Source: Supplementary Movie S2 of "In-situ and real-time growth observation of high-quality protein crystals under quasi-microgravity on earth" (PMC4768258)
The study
The authors built a system in which an upward magnetic force offsets gravity on water-based drops (quasi-microgravity), with a periscope that photographs sitting drops inside the magnet bore. They test it on two purified proteins. No cells are filmed.

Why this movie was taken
It is the time-lapse for ZPαβ, a heterodimeric zinc protease from Thermus thermophilus HB8 made in E. coli. The drop was 1 µl of protein (10 mg/ml) plus 1 µl of 1 M sodium-potassium phosphate (pH 6.1–7.1), equilibrated by vapor diffusion against 20 µl of precipitant at 20 °C. Field 8.4–14.0 T; effective gravity for water about −0.11 to 0.15 G. Single panel, seen through the side wall of the plate; no fluorescent marker is described. One picture every 10 min; the clock gives hours and minutes, apparently since setup, ending at 53h00m. The first frame is dark with a light flare and no clock, probably an opening effect. No scale bar is visible in the frames seen.

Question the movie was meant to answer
Do crystals form in this drop, and if so when, where and in what orientation, and does the drop itself change?

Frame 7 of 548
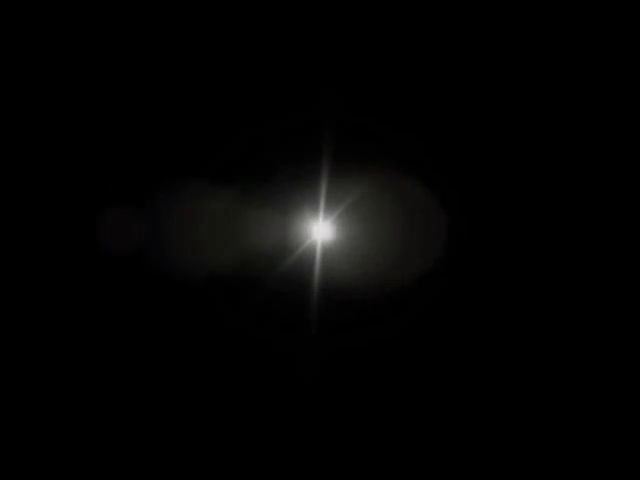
The system is a 2 µl sitting drop holding purified ZPαβ, a zinc protease built from two different subunits, in sodium-potassium phosphate. Mixing halves both stocks, so the protein starts near 5 mg/ml and the phosphate near 0.5 M. Water then leaves the drop as vapor for the saltier reservoir, concentrating protein and salt together. Phosphate competes for the water that keeps the protein dissolved, so the solution can become supersaturated; heterodimers may then pack into ordered nuclei, which grow by taking molecules from the surrounding liquid.

In ordinary gravity, growing crystals commonly settle, and the lighter, protein-depleted liquid around them rises, driving convection. Here an upward magnetic force nearly cancels the weight of water, which should weaken both effects and leave supply more dependent on diffusion. The field may also turn crystals, because the aligned peptide bonds in a lattice can add up to a preferred magnetic direction. The movie will test whether and when crystals appear, where they sit, how they point, and whether the drop shrinks or changes shape.

The drop's present state cannot be read: the frame shows only a flare on darkness, probably an opening effect, with no drop outline or clock. It is evidence neither for nor against crystals.

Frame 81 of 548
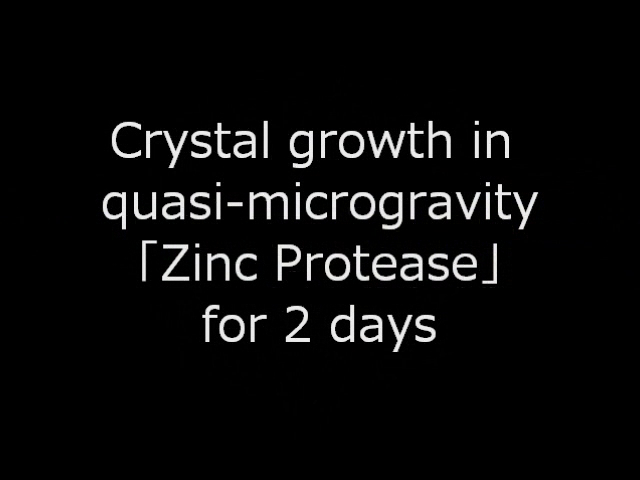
The protein drop has still not been shown, so nothing can be said yet about ZPαβ's solubility, nucleation or growth. The flare gives way to a title card announcing zinc protease crystal growth in quasi-microgravity over 2 days, which confirms that it was an opening effect. These frames have no experiment clock and should not be counted as drop time.

The title states the authors' claim that crystals grow, but when, where and how they are oriented must come from the drop itself. Two days is a plausible span for this chemistry: in other vapor-diffusion setups, microlitre drops lose water to the reservoir over hours to days, and nuclei often appear only after a lag, once supersaturation is high enough for clusters of protein to survive rather than redissolve.

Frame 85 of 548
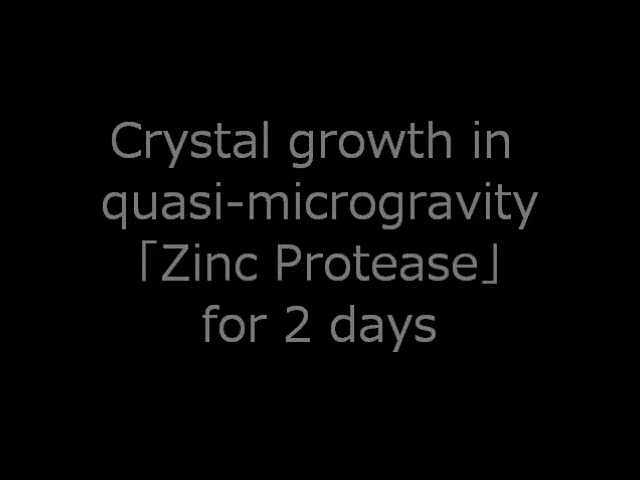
The ZPαβ drop is still out of view, so this interval says nothing about whether the protease is dissolved, nucleating or growing. Only the title card fades, which is an editing transition; none of the dimming reflects the protein, the phosphate or the drop's optical clarity, and no experiment time can be assigned to it.

When the drop does appear, its first clear picture will be the baseline for everything later. A clear drop with no solid would fit protein still in solution or clusters too small to see. Diffuse cloudiness would instead suggest disordered precipitation, while faceted bodies would suggest that heterodimers had already packed into a lattice. The drop's initial outline matters as well, because later shrinkage would be the visible sign of water leaving for the reservoir and of protein and salt becoming more concentrated.

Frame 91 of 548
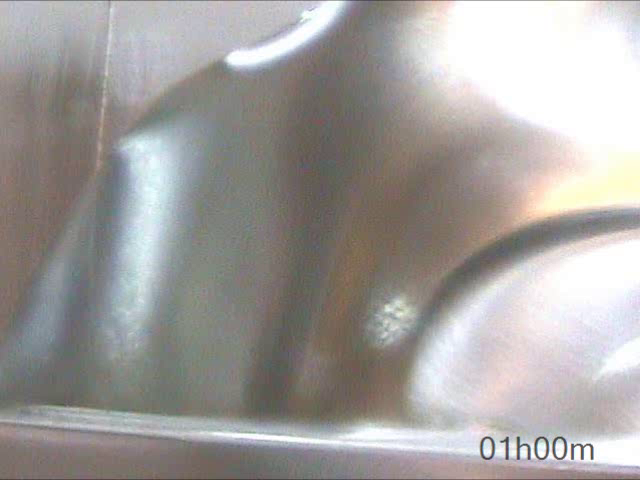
ZPαβ shows no recognizable crystals at 1 h: no faceted solid or diffuse cloudiness stands out, although glare could hide small ones. That fits protein still dissolved, or in clusters too small to resolve, early in vapor diffusion. Probably only part of the water exchange has happened, so supersaturation may still be too low for nuclei to survive, or nuclei may exist but be too small to see.

The liquid's outline is uncertain. A smooth, dark-rimmed dome rests on the well floor beside a larger curved, translucent body; either could be the drop's edge, or the dome could be the lamp refracted through the drop. The speckled patch next to the dome is equally unassigned: precipitate, a rough spot in the plastic, or a reflection. Only if it grows or moves would protein be a likely cause. This single picture sets the baseline and cannot show whether the drop has already shrunk.

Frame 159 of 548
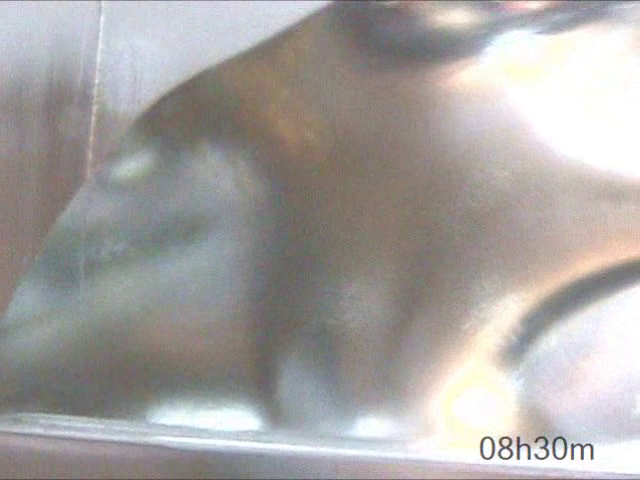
ZPαβ still shows no recognizable crystals at 8 h 30 min, but the liquid is probably losing water to the reservoir. The dark-rimmed dome retreats smoothly and steadily throughout, while highlights inside the larger translucent body shift with it. A curved liquid surface acts as a lens, so gradual loss of volume or change of curvature would move these refracted images, as would a slow drift of the liquid on its support. The larger body's outer edge changes much less, so the amount of water lost cannot be measured here.

My earlier test for the speckled patch was too simple: it grows and moves, but it follows the dome's rim and then nearly fades away, which suits refracted light better than precipitate. The new glow near the well floor is smooth and unfaceted, so it is probably optical too. Protein and phosphate are presumably becoming more concentrated, with any nuclei too small to see or hidden by glare.

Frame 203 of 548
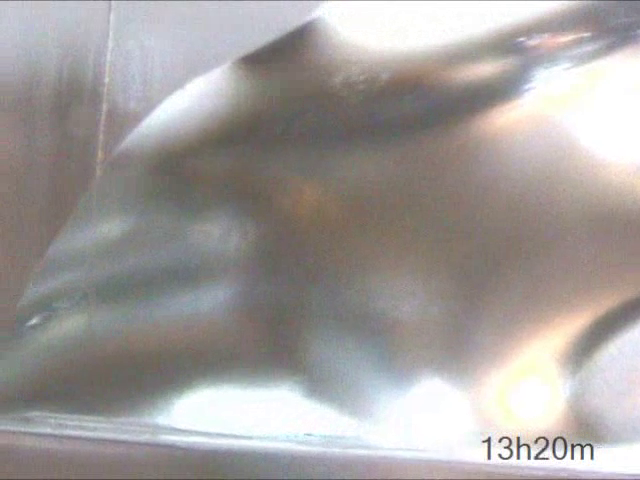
ZPαβ still has no confirmed crystals at 13 h 20 min, while the drop's surface probably keeps changing curvature as water leaves for the reservoir. Highlights spread gradually along the upper surface and base, and the dark-rimmed dome retreats further, yet the broad outer contour barely moves. Loss of water from a drop whose edge is pinned to the plastic would do this, lowering and reshaping its surface without drawing in its footprint. This makes the larger body the likelier drop and the dome probably a refracted image. A mark on the plate also shifts slightly, so drift of the plate or camera explains part of the motion, but not the dome's larger retreat.

A small, sharp glint now stands out near the drop's outer margin. It could be an early crystal, but similar speckles were already sliding toward that margin along a refracted band, so optics are the safer reading. If it keeps sharp faces and enlarges while the highlights around it shift, lattice growth would become more convincing.

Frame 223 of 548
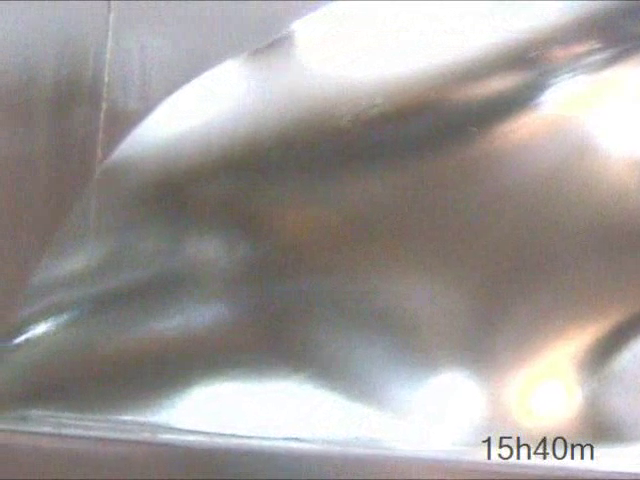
ZPαβ still has no confirmed crystals at 15 h 40 min, and the glint I flagged as a possible early crystal now looks optical. It lengthens steadily into a smooth streak lying along a refracted band at the drop's margin, without gaining faces or a fixed outline as a growing lattice should.

The drop's surface probably continues to flatten or change curvature as water leaves. The bright reflections along its upper side spread toward each other, nearly erasing the dark gap between them, and the dome retreats further, while the outer contour stays almost fixed. That continues to favor a pinned edge, though slow drift of the plate may contribute.

The speckles beneath the upper surface are squeezed into a narrower line as this band shifts, so they do not behave like accumulating precipitate. A tiny pale fleck now shows deeper in the drop; it is too faint to assign, and only persistence and enlargement would support nucleation there.

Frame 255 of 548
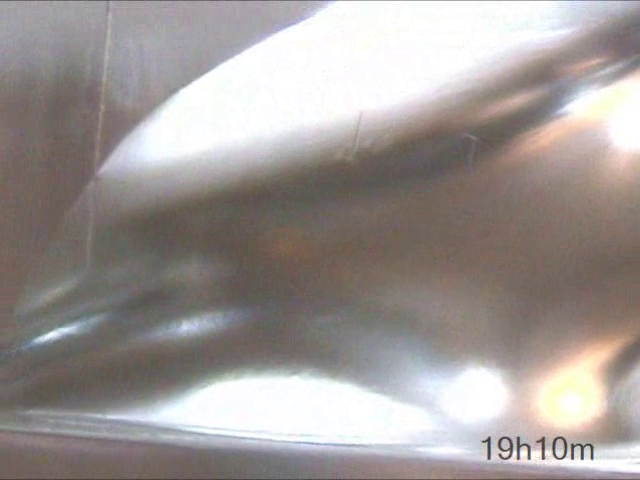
ZPαβ is probably now crystallizing: two thin, straight-edged bodies lengthen beneath the drop's upper surface, so heterodimers seem to be joining a lattice much faster along one axis. One needle emerges from the speckles around 16h10m to 16h50m and extends progressively through 19h10m, by which time its upper end reaches an overexposed highlight, so its full length may be hidden. The pale fleck persists as a short oblique arm and then, after about 18h, sprouts a downward arm, passing my test of persistence and enlargement. I was wrong to treat all those speckles as optical; some may mark solid from which the needle grew, perhaps nucleated at the liquid surface.

The long needle and the downward arm both stand nearly upright. Magnetic torque could favor this, but two examples seen through a curved surface cannot prove it. No crystal can be seen sinking or drifting free through the liquid below. Shifting highlights suggest water loss continues, sustaining supersaturation. Shape alone cannot exclude phosphate crystals.

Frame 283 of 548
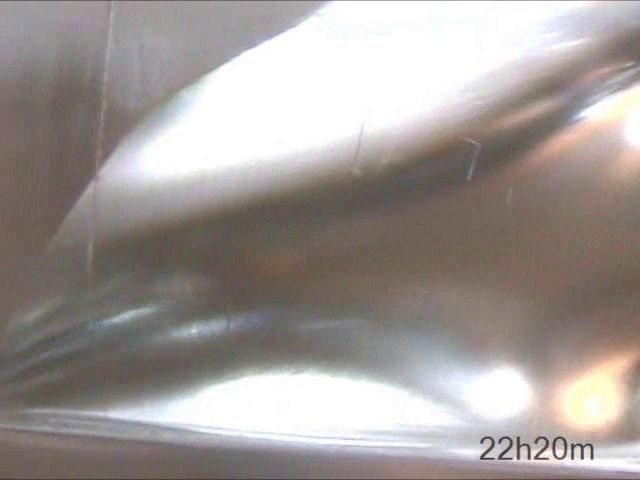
ZPαβ probably continues to crystallize. The hooked body's downward arm lengthens and sharpens throughout. The first needle's visible part changes little, but its upper end runs into an overexposed highlight that is moving down over it, so its growth cannot be judged and it need not have stalled. A third crystal probably nucleates deeper, beside the hook: a faint fleck at about 19h40m to 20h10m becomes a thin upright sliver by 20h40m to 21h20m and then persists.

This new sliver moves only slightly, downward in step with the hook, so it is either attached or nearly weightless in the liquid. The three long axes now run almost parallel, leaning slightly the same way, and the hook's arm tilts a little further. That strengthens the case for magnetic alignment, although the hook's short arm points elsewhere, as a joined crystal or branch could. Reflections keep drifting, and the crystals shift slightly downward relative to the plate. Both are consistent with a surface that flattens as water leaves, which would move refracted images as well as liquid.

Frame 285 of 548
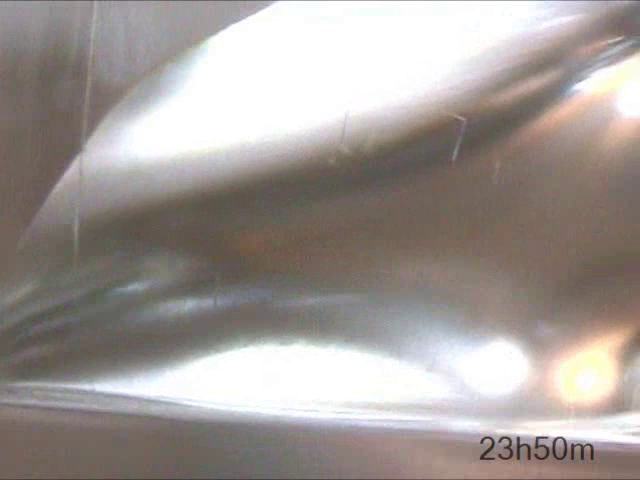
ZPαβ probably keeps crystallizing, modestly: over the 90 min the clock skips here, the hooked crystal's downward arm lengthens a little and stays sharp. The first needle shows no clear gain and looks fainter, probably because its contrast against the bright band has changed rather than because it dissolved. Pale flecks around its base stand out more and may be small new crystals, but one picture cannot settle that. The third sliver persists and its outline is less simple, possibly with a short branch.

The plate's mark, floor and crystals all jump together, so the plate or camera moved; this is neither sinking nor drop collapse. Because the crystals follow the mark closely, they seem held in place, or at least did not drift far. The dome and lamp images shift less sideways, supporting refraction.

A thin upright line low in the drop, already present at 22h20m, also follows the plate; it could be a fourth crystal in silhouette, a refracted image or a scratch. The long axes stay nearly parallel, consistent with magnetic alignment.

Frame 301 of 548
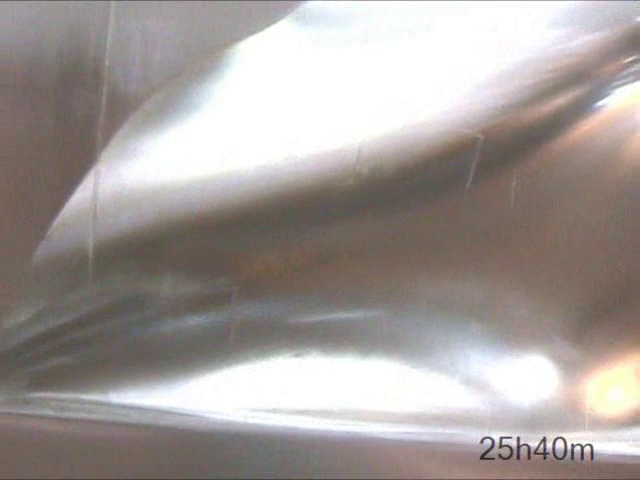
ZPαβ probably keeps joining crystals already present, with no clear new nucleation and no cloudy precipitate. The hooked crystal's downward arm lengthens by roughly a sixth, and its short oblique arm may gain slightly. The third sliver grows proportionally more and becomes a clean, straight line, which weakens my suggestion of a branch. The first needle stays faint against the bright reflection, which covers its upper end, so its growth cannot be judged.

The thin upright line low in the drop extends downward and acquires a short oblique arm at its top. That growth rules out a scratch, and its shape so resembles the hook that it may be a second, refracted image of that crystal; a separate fourth crystal growing in the same habit is the alternative.

The crystals jitter with the plate's mark but also shift slowly downward relative to it. The hook and the sliver move together, by roughly a quarter of the sliver's length. Free crystals of different sizes would be expected to sink at different rates, so this shared shift fits a changing surface lens, a flattening drop or the view recovering from its jump better than sedimentation. Their long axes remain nearly parallel, still consistent with magnetic alignment.

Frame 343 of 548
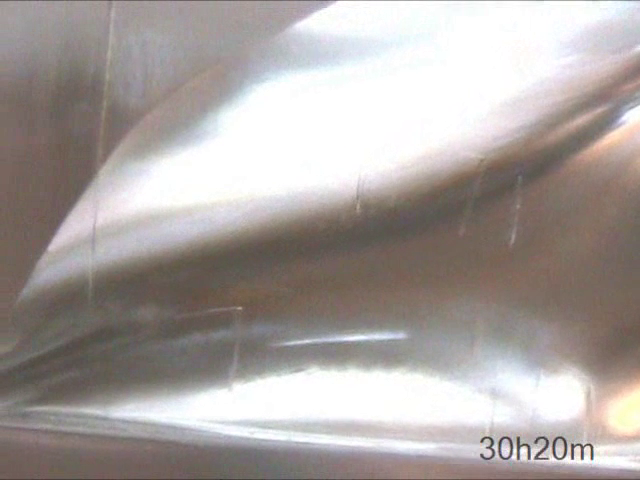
ZPαβ probably keeps crystallizing, with heterodimers still joining the long ends of existing needles rather than forming cloudy precipitate. The third sliver gains fastest and steadily, nearly doubling in length and extending both up and down relative to the plate. The hook's downward arm lengthens by roughly two-fifths. Sustained growth implies the liquid is still supersaturated, perhaps because water loss, suggested by reflections sweeping down the drop, offsets protein consumption. Changing magnification through the surface may add to the apparent gain.

The first needle sharpens again, supporting my view that it had lost contrast rather than dissolved. The flecks at its base fade instead of enlarging, so they were probably not new crystals.

The lower hooked body lengthens too, and its oblique arm extends several-fold. The upper hook's short arm is lost in glare, so a refracted copy and a separate crystal both remain possible. Faint upright lines near the floor are clearer, with the same ambiguity. The long axes still lean the same way, consistent with magnetic alignment, while the oblique arm shows that not every growth direction follows it.

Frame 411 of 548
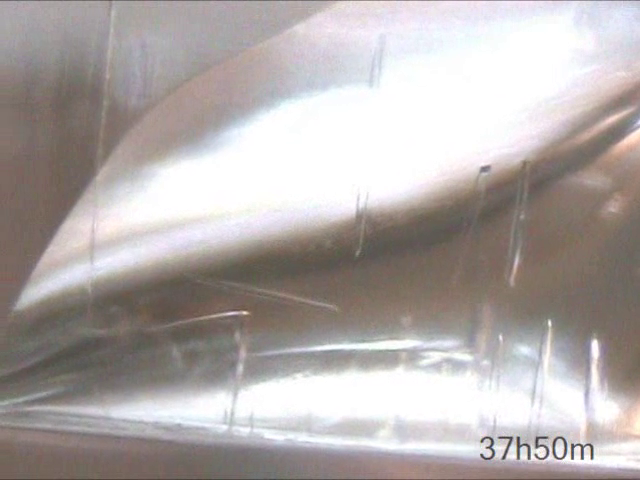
ZPαβ probably keeps crystallizing, and its needles now thicken visibly as well as lengthen. The third sliver lengthens by roughly three-quarters and resolves into a rod with two parallel edges, so heterodimers are probably joining its side faces too. The first needle extends downward and likewise resolves into two edges. A faint dark spot at the hook's top sharpens into a small block from about 31h40m, perhaps its short arm seen end-on or a joined crystal.

A new needle appears faintly above the lower hook by about 31h, is distinct by 32h20m and more than doubles in visible length by 37h50m, lying far from upright. This weakens simple magnetic alignment of every long axis, though attachment before turning could hold it there.

Another upright pair of lines emerges near the upper surface from 34h00m and climbs. It lies on the upward extension of the first needle's two edges, with nearly the same spacing, across a highlight too bright to see through. It is therefore probably that needle's upper part, which makes this the longest crystal in view, growing at both ends; a refracted copy is less likely.

Uprights near the floor extend upward, either as rooted crystals or as inverted images. All the clear crystals keep shifting slightly downward together. The outer contour barely changes, and continued growth implies persistent supersaturation.

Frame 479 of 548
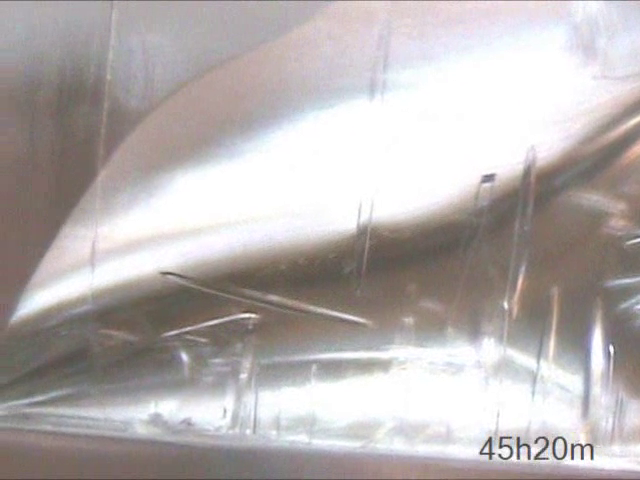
ZPαβ probably keeps crystallizing, with heterodimers adding to both the ends and sides of existing needles, so the liquid apparently remains supersaturated. The third sliver, now a broad rod, and the strongly tilted needle each lengthen by roughly two-fifths. The first needle's lower tip also advances, while the aligned lines above the highlight climb toward the edge of view and widen in step with it, supporting one long crystal. The tilted needle extends at both ends and thickens, yet barely turns. A field acting on a free crystal should have rotated it, so it is probably attached; otherwise its torque is too weak.

The dark block enlarges and now caps two parallel edges, making it more likely the end face of a prism than the joined crystal or short arm I suggested.

The uprights near the floor climb as the needles above extend downward. One bright-capped upright reaches the rod's tip at about 43h to 44h and then rises past it, side by side. The rod's own mirror image in the floor should meet its tip, not pass it, so that upright is more likely a crystal growing up from the floor, although a refracted copy of another needle remains possible. An irregular dark clump near the floor and bright spikes at the far side become clearer from about 40h20m to 41h40m; they may be further crystals or refracted copies. The outer contour barely changes.

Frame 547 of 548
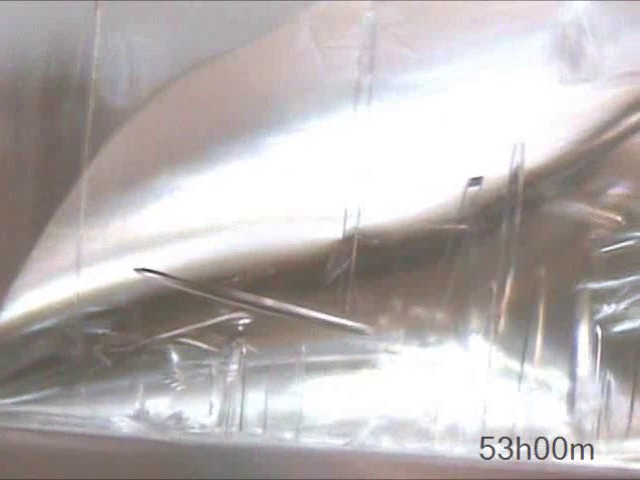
ZPαβ probably keeps crystallizing to the end, but more slowly: the strongly tilted needle lengthens by about one-seventh and the broad rod by roughly a tenth or less, against about two-fifths each in the previous, similar interval. Heterodimers joining the lattice are probably depleting the liquid toward the protein's solubility, faster than water loss can restore supersaturation. The tilted needle still extends at both ends and thickens without turning, strengthening the case that it is held in place.

Nucleation may not have stopped. A pale oblique blade develops beside the first needle's lower part, and a thin, nearly level line sharpens beside the capped prism from about 49h10m, though refraction could produce either.

At 53h the drop holds several crystals, recognizable since about 16h. Most of the clear long axes are near upright, consistent with magnetic alignment, but the tilted needle is an exception. The outer contour barely changes, and no general cloudiness develops.

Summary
The drop holds purified ZPαβ, a two-subunit protease, in phosphate. Water passing to the saltier reservoir should concentrate both until the protein is supersaturated and heterodimers pack into a lattice. From 1h to 15h40m no crystal could be confirmed, consistent with protein still dissolved or nuclei too small to see, while shifting refracted images suggested that the liquid's surface was changing. Thin, straight bodies, probably ZPαβ crystals, became recognizable around 16h10m–16h50m beneath the upper surface and were clear by 19h10m. A third appeared deeper around 20h. Through 30h20m growth was mostly along the long axes; later the needles also thickened into rods, and a strongly tilted needle appeared from about 31h. The first needle probably grew at both ends and became the longest crystal, its middle hidden by an overexposed highlight. Growth slowed toward 53h, probably because protein was running down faster than water loss restored supersaturation. No crystal was seen to sink freely. Instead the clear crystals shifted slowly downward together relative to the plate, more slowly with time, which fits a flattening drop or a changing surface lens better than sedimentation. No general cloudiness developed.

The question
The movie answers this partly. Crystals form: none are confirmed at 8h30m (frame 159), several needles are present at 19h10m (frame 255), and larger ones at 30h20m and 53h (frames 343 and 547). Needle shape and slow growth suit ZPαβ but do not prove the solid is protein. In the companion movie of the colored protein mKO, the liquid loses its color between about 11h and 17h30m as colored crystals grow, so depletion is visible there; in the ZPαβ drop it is only inferred. The first crystals lie beneath the upper surface; later ones appear deeper and near the floor, where some may be refracted images, but at least one upright rises past the rod's tip and is probably a crystal growing from the floor. Most clear long axes stand near upright, consistent with magnetic alignment, but the tilted needle does not, and there is no field-free control. The drop's outline stays nearly fixed for 52 h; its surface curvature probably does not. Volume loss cannot be measured.

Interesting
1. The crystals lengthen first and thicken visibly later. Falling supersaturation may change the relative growth of end and side faces, or the sides may simply have been too thin to resolve. Confidence is moderate. Measure both dimensions at fixed protein concentrations in a flat, distortion-free cell, and confirm protein by diffraction or ultraviolet fluorescence.

2. The tilted needle extends at both ends for about 22 h with almost no rotation. It may be anchored by a surface or another crystal, or the magnetic torque may be too weak. In earlier work, lysozyme crystals oriented in a field, but α-amylase crystals that nucleated on the cell bottom and stuck there did not (PMC5133904), which favors anchoring. I am fairly sure it does not turn, less sure why. Film it from two directions, nudge it to test attachment, and compare drops with the field on and off.

3. The clear crystals move downward together relative to the plate by nearly half the rod's 30h20m length between about 26h and 51h, while the drop's outline stays put. In the mKO movie, crystals keep their height above the floor from about 20h to 47h40m. The ZPαβ drop may be flattening as it loses water, or its surface may be changing as a lens. I am fairly sure of the shift, unsure of the cause. Add fixed beads on the plate behind and inside the drop, and measure the surface profile independently.

